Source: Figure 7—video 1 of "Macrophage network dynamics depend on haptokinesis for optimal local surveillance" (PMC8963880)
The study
The authors use mouse bone marrow-derived macrophages (BMDMs) in 3D gels, and mouse tissues, to ask how the shape and motility of single macrophages influence what a whole macrophage population does in its surroundings.

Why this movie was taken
It shows the basic dead-cell assay with wild-type cells. Unstained wild-type BMDMs, seen in phase contrast (grey), are embedded in 40% matrigel together with mouse neutrophils that were aged overnight in serum-free medium, so that they die over time. The neutrophils were labelled beforehand with pHrodo Red (red), a dye reported to brighten after uptake by a phagocyte. One panel, one field, 20x objective, Incucyte S3 instrument with autofocus; cells can move out of the focal plane. One image every 15 min; the label reads "Time lapse 30 hours". The file opens with a title card. No running clock or scale bar is visible in the frames supplied.

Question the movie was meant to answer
How do the macrophages and the red-labelled neutrophils behave over time, and does the red signal change in amount or location?

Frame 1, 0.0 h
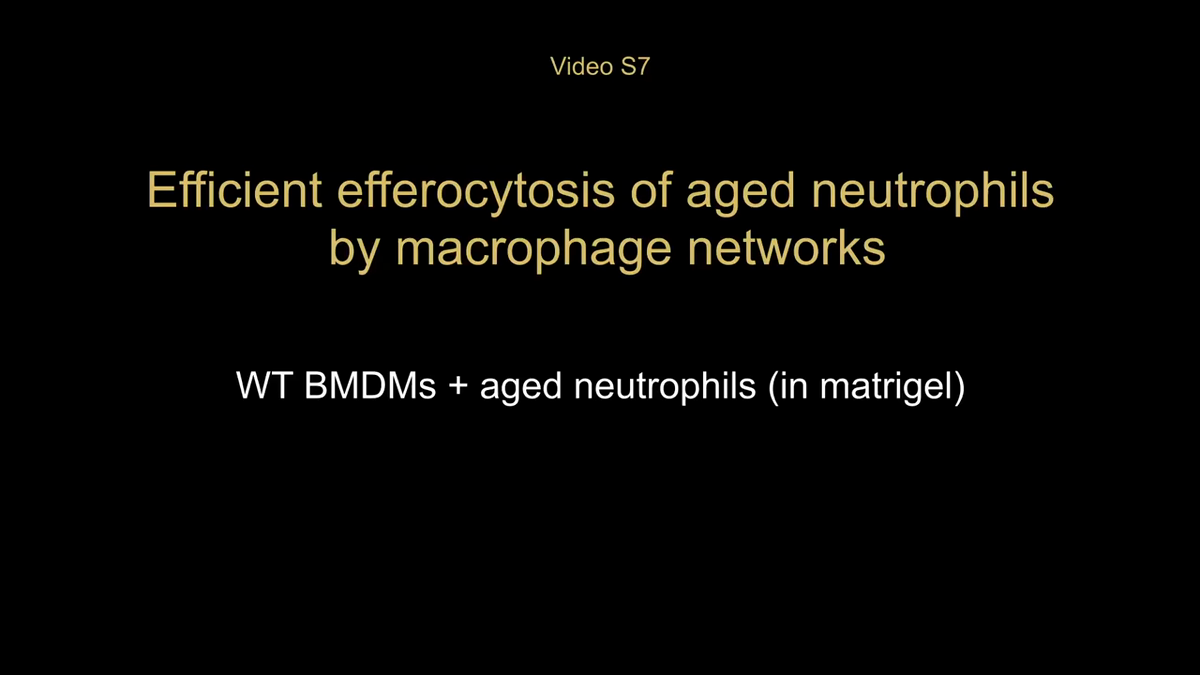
Macrophages clear dying cells by efferocytosis, and this assay asks how they do so inside a three-dimensional matrix. Aged neutrophils lose survival signalling and enter apoptosis. In other work, such cells expose phosphatidylserine, which macrophage receptors bind directly or through bridging proteins; Rac-driven actin then wraps the corpse, and the phagosome acidifies as it fuses with lysosomes. pHrodo Red reports that last step because it brightens at low pH. It was loaded into the neutrophils beforehand, so weak signal could also come from corpses not yet eaten, and brightening within a macrophage would be stronger evidence of uptake than red signal alone.

Matrigel, rich in laminin and collagen IV, holds the corpses in place, so a macrophage must crawl to them or reach them with protrusions. Wild-type macrophages are known to use integrins, linked to actin through talin, to grip such matrix and spread into elongated, branched shapes. Many cells extended this way could probably sample the gel as a network.

The biological state cannot be read yet: this frame is only a title card, with no macrophage, neutrophil or pHrodo signal. Its phrase "efficient efferocytosis" is the authors' conclusion, which the coming frames must test.

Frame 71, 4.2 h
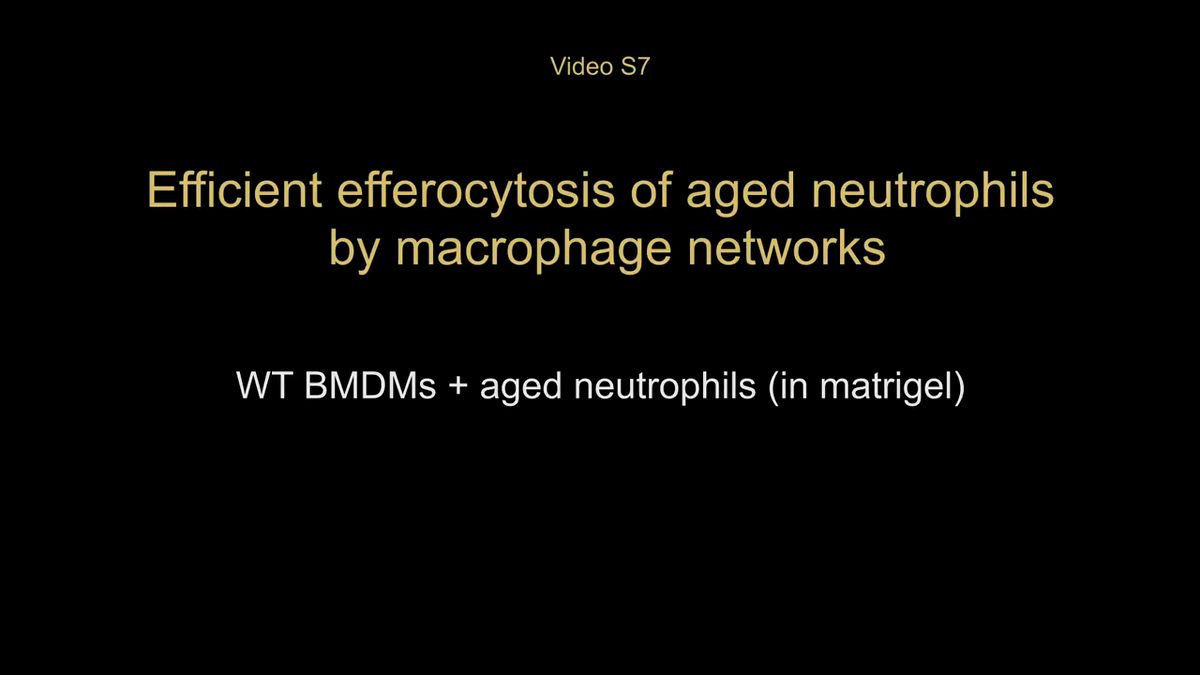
The macrophages and neutrophils are still out of view: the title card remains, so no search, engulfment or pHrodo brightening can be read from this interval. That says nothing about whether efferocytosis was slow or fast.

Because the time labels are worked out from frame number, the 4.2 h assigned here is probably card time rather than culture time, and the cells' own clock likely starts only when the first image of the gel appears. This matters for kinetics: in other work, macrophages can engulf an apoptotic cell within minutes and acidify the phagosome over tens of minutes, so an offset of hours would distort any estimate of how quickly corpses are found and cleared. The first cell image should therefore serve as the baseline, showing how far the macrophages have already spread in the matrigel and how much pHrodo signal the neutrophils carry at the outset.

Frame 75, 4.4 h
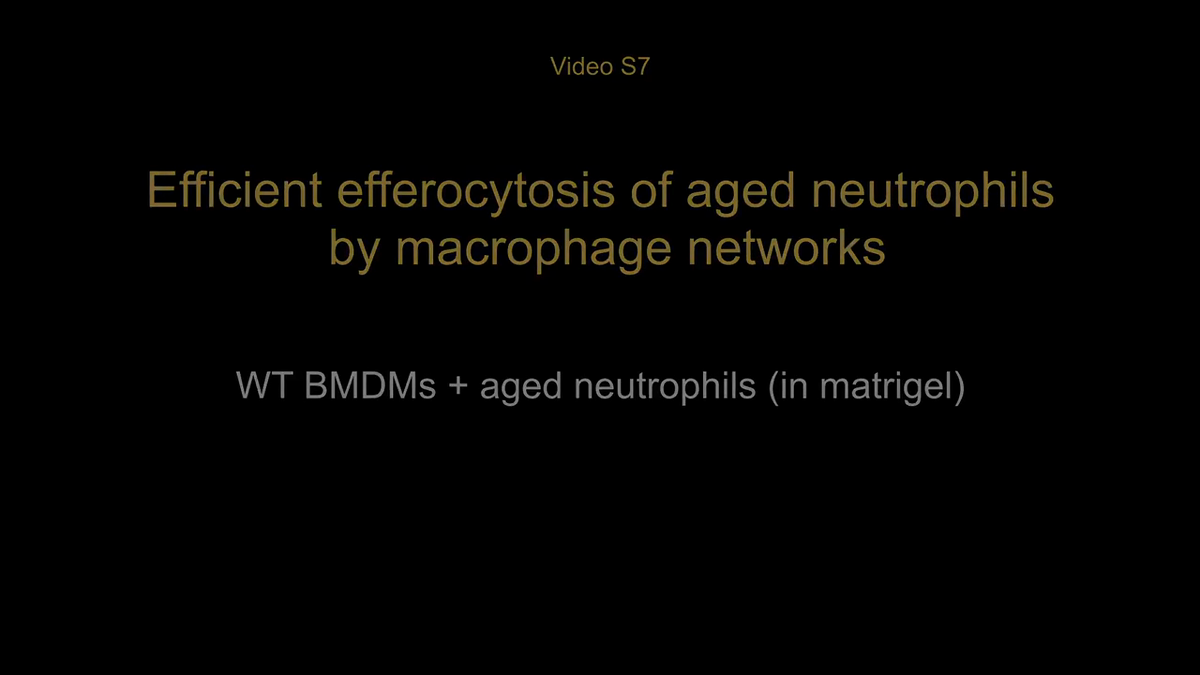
The macrophages and neutrophils are still not in view: only the title card is shown, now fading out, so this interval holds no evidence of migration, contact, engulfment or phagosome acidification. The dimming belongs to the card and is not a loss of pHrodo signal.

When the gel does appear, the amount and the location of the pHrodo signal will need separate readings. Total signal could rise because macrophages acidify the corpses they have eaten, but probably also if dying neutrophils acidify their own cytoplasm, as apoptotic cells are known to do in other work. Relocation is the more specific sign of efferocytosis: signal scattered as single neutrophil-sized spots should gather inside macrophage bodies and then travel with them. A macrophage carrying several such spots would point to repeated rounds of uptake by one cell.

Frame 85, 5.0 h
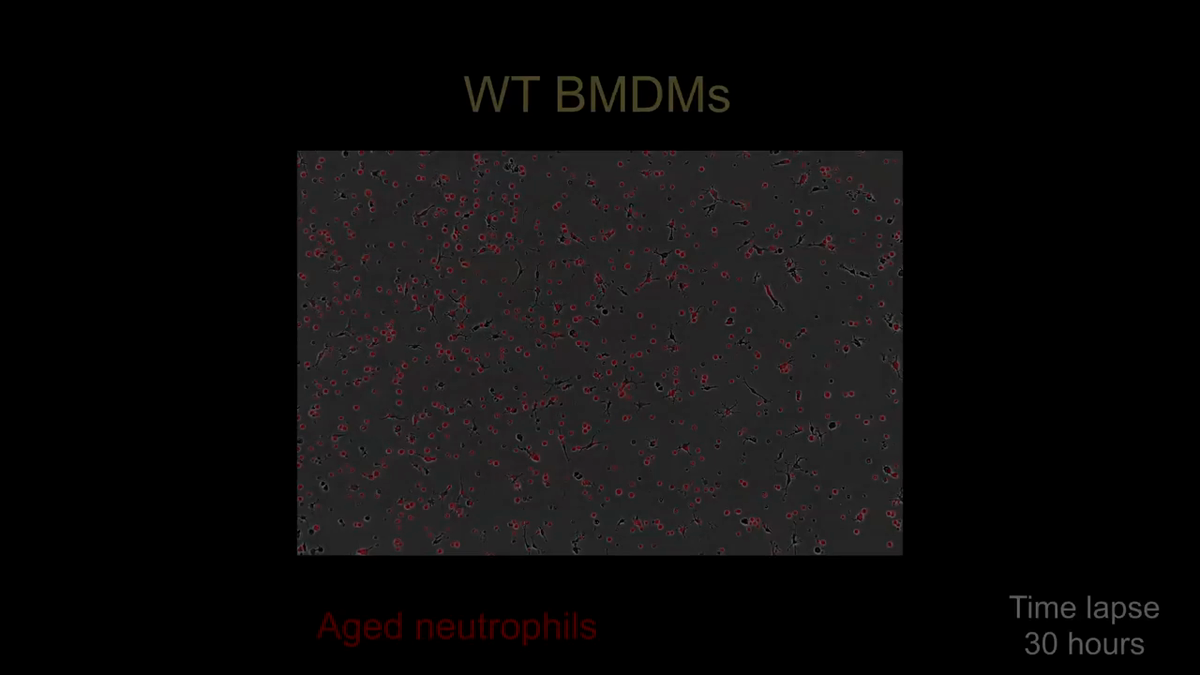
The macrophages begin the recording already gripping the matrix: many have short, branched or spindle-shaped bodies with thin protrusions, which round cells could only have formed by polymerising actin and pulling on the gel before imaging started. They stand mostly apart, so a continuous network is not evident yet. Far more numerous are the neutrophils, round, compact and scattered singly or in small clusters, as expected of dying cells held by the matrigel.

Most pHrodo signal sits in these free neutrophils, which confirms that the dye is visible without uptake; leftover fluorescence and acidifying cytoplasm probably both contribute. Some signal, however, already overlaps elongated macrophage bodies and follows their outline. Those macrophages have probably eaten neutrophils already, although corpses lying above or below them could look the same. The picture is still fading in, so its dimness says nothing about pHrodo level; location is the usable baseline.

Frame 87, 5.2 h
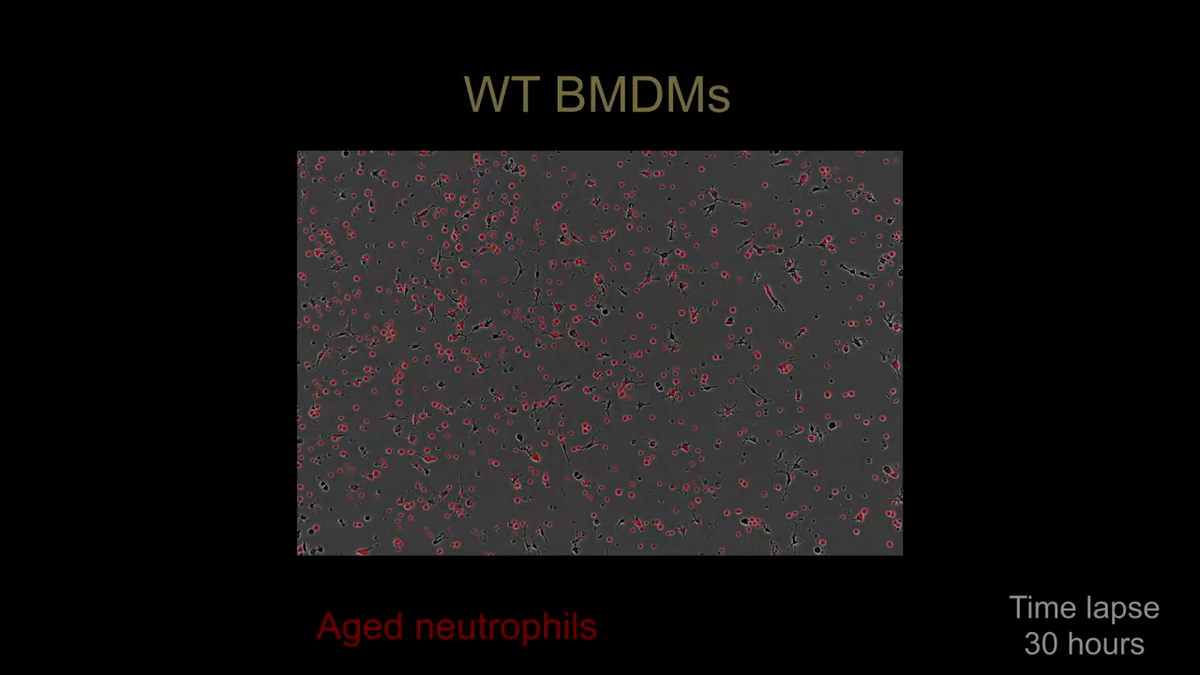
The macrophages and neutrophils are still seen in one opening image that is fading in, so this interval cannot show whether any of them moved, ate or stayed still. Matching positions and branched shapes are what a held picture must give, and do not show that the matrigel holds the corpses. The apparent rise in pHrodo is not acidification, because the background and captions brighten with it.

The clearer view does sharpen the baseline. Most pHrodo still sits in free, round neutrophils, many within about a cell length or two of a macrophage, so short protrusions could probably reach them without much crawling. Among the elongated macrophages, some show little or no pHrodo, while a few overlap strong signal, in one case concentrated at one end of the body. This uneven load suggests that some cells have already eaten and others have not, though overlap in depth remains possible.

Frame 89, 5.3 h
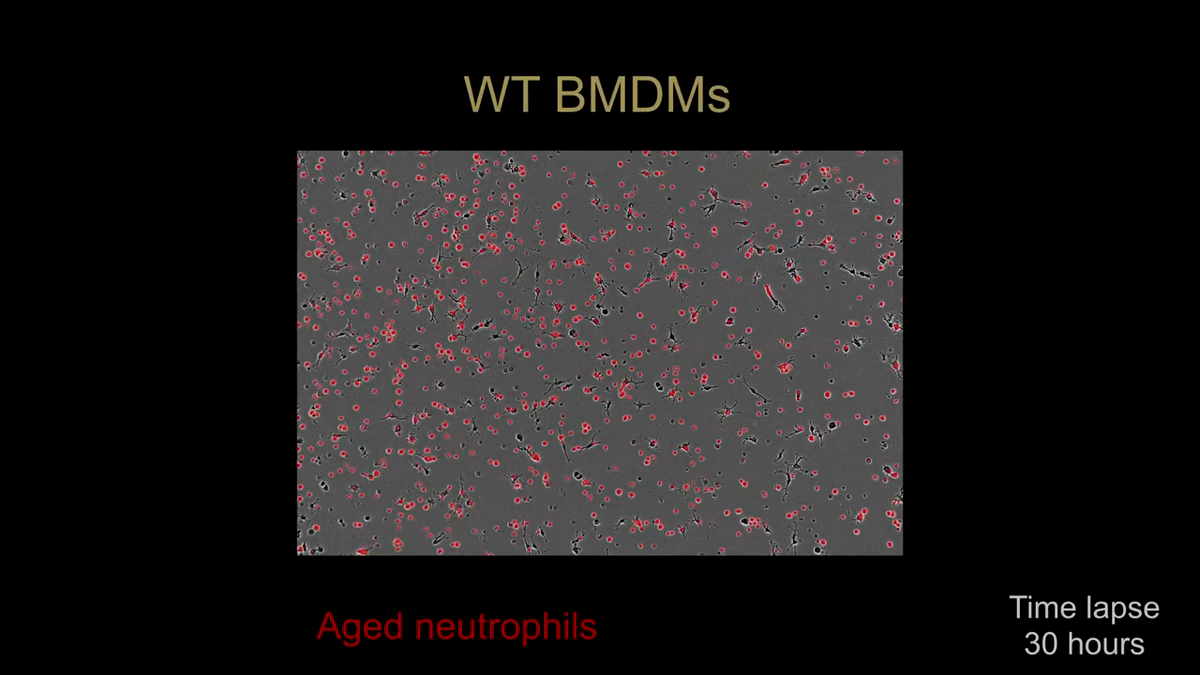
The macrophages and neutrophils show no change because the opening image is being held while it fades in: every branched process, round corpse and pHrodo-loaded macrophage matches its earlier position and shape exactly. The pHrodo signal strengthens together with the phase-contrast background and captions, so the fade explains it, not phagosome acidification.

The brighter view adds one detail to the baseline. Neutrophils are denser on one side of the field than on the other, so macrophages start with unequal supplies of corpses. Those in the crowded region could probably feed by reaching with their protrusions, whereas those in the sparse region may have to crawl. Small dark bodies with little or no pHrodo also lie among the labelled neutrophils; they could be poorly labelled corpses, fragments or rounded macrophages, so pHrodo may not report every possible target.

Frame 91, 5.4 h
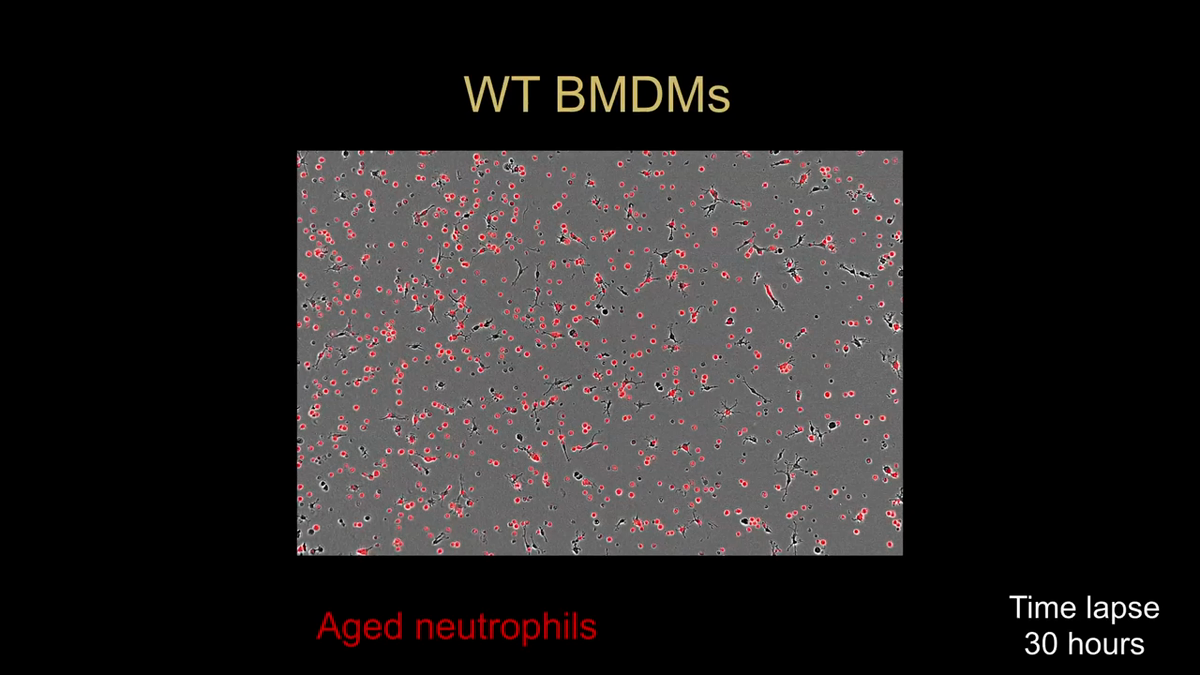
The macrophages and neutrophils again show no visible biological change: each branched cell and each corpse keeps its place and outline, and pHrodo brightens only in step with the rest of the picture. This is still the opening image fading in, so it cannot tell us whether the cells were active or idle.

At nearly full brightness, the free neutrophils prove unequal. Many are round and filled with pHrodo, with a bright phase rim, which suggests compact bodies that have not yet broken up. Others are faint. Uneven dye loading, different stages of dying or different depths in the gel could each explain this, so a bright cell is not necessarily an eaten one. In the crowded region, several branched macrophages have pHrodo-positive bodies while their thin processes look largely unlabelled. That fits cargo held in phagosomes near the cell centre, though a corpse lying over the body could look similar.

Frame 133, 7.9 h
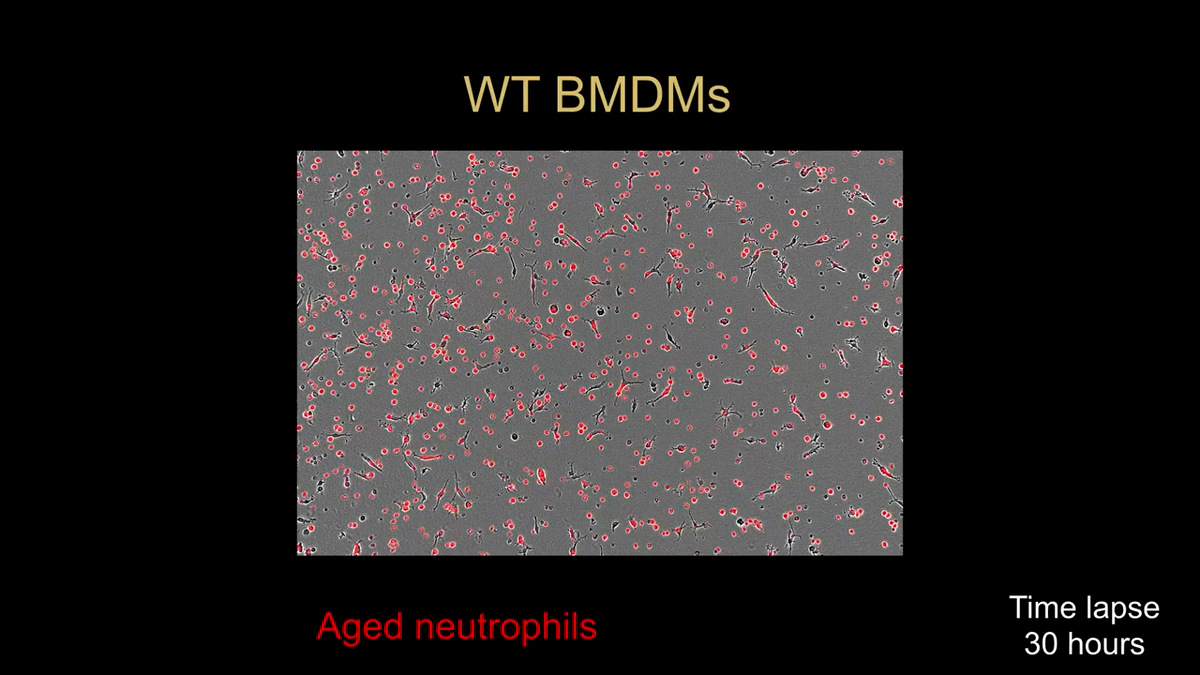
The macrophages are now crawling and reshaping in the gel, while most neutrophils stay put: a string and a tight cluster of corpses in the crowded region keep their arrangement as macrophages around them change position and shape. This contrast, the first with real movement in it, supports the idea that the matrigel holds corpses in place. The picture renews only every third frame, one 15 min image each time, so about 1.25 h of culture has passed since the opening image. Within that time many macrophages have lengthened from short, spiky forms into spindles, probably by actin-driven protrusion and integrin grip on the matrix. Motility is uneven, since one star-shaped cell and one long, pHrodo-loaded cell have hardly moved.

More elongated macrophages now carry pHrodo along their bodies, and one loaded cell stretches, then becomes compact, with the signal following its shape. That favours internal cargo over a corpse lying above it, so efferocytosis is probably under way. Roughly 450 stationary neutrophils remain in the field, about as many as at the start, so clearance has barely begun.

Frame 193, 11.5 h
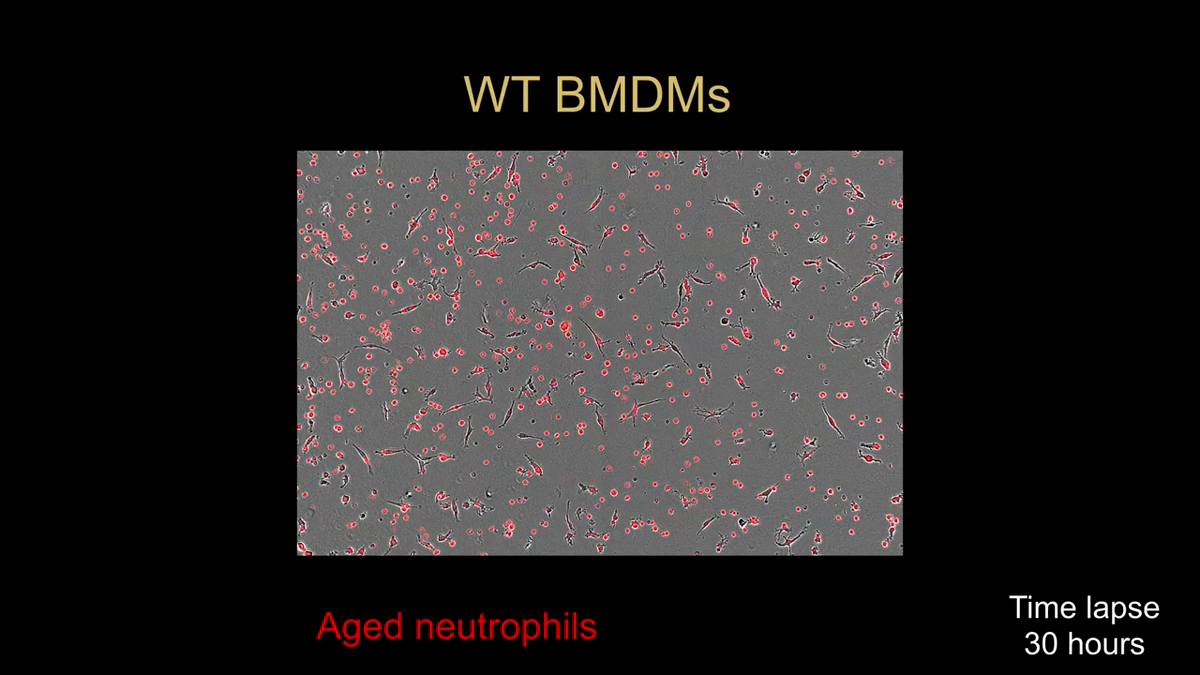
The macrophages are now thinning the corpse population while continuing to crawl. Stationary neutrophils fall by about a fifth over five hours of imaging, from roughly 450 to 360, with larger fractional losses in the middle and the sparse side than in the crowded region. Macrophages carrying pHrodo stay prominent, as efferocytosis predicts, although disintegration or drift out of focus could remove some corpses. A tight cluster in the crowded region still persists, so access or chance encounter, rather than corpse number alone, probably limits uptake.

Many macrophages have grown longer, and most change position between successive views, which suggests that eating does not stop migration. The star-shaped cell instead stays in place, extends its arms and then draws out along one axis, so staying put does not mean being inactive. One pHrodo-rich body alternates between stretched and rounded forms, probably a heavily fed macrophage. A file of corpses in the crowded region dims by about a third, but the typical free neutrophil keeps its brightness. Displayed pHrodo over the whole field nevertheless falls by about a quarter, so uptake is not producing a net rise.

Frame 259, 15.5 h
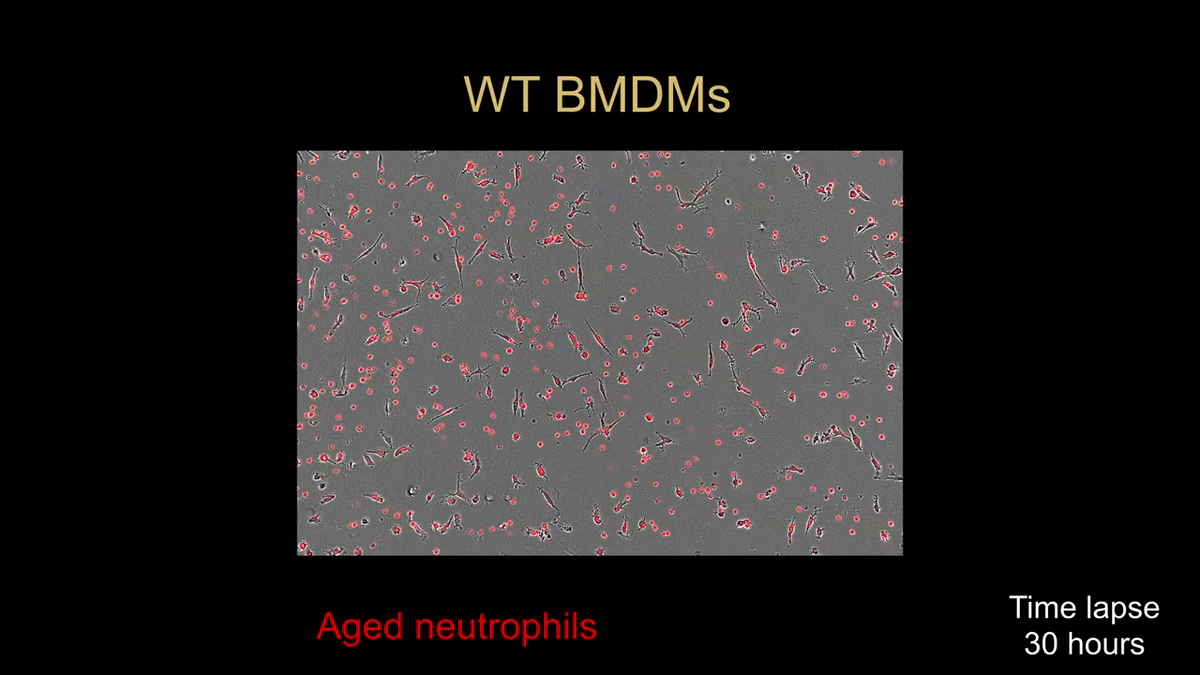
The macrophages keep clearing the gel: stationary neutrophils fall from about 360 to 240 over 5.5 h of imaging, on the crowded side as well as in the middle. Those that remain, including a row in the lower part of the field, keep most of their brightness, so corpses mostly disappear whole rather than fading away.

One loaded cell stretches over about two and a half hours into a very long, thin bipolar form, then shortens into a branched shape within half an hour. Integrin grip at both ends followed by actomyosin-driven release could explain this. A bright bump on its middle is not all cargo: a round corpse lies against its flank for hours and stays behind, uneaten, as the cell reshapes.

Taking up corpses is clearer in a short, already loaded macrophage in the upper middle. It crawls to two adjoining neutrophils, touches them, and over about an hour they merge with its outline, leaving one round, very bright body. A neighbouring long macrophage rests the forked end of its process against that body, so what looks like a distant corpse being handled is a second, freshly fed macrophage.

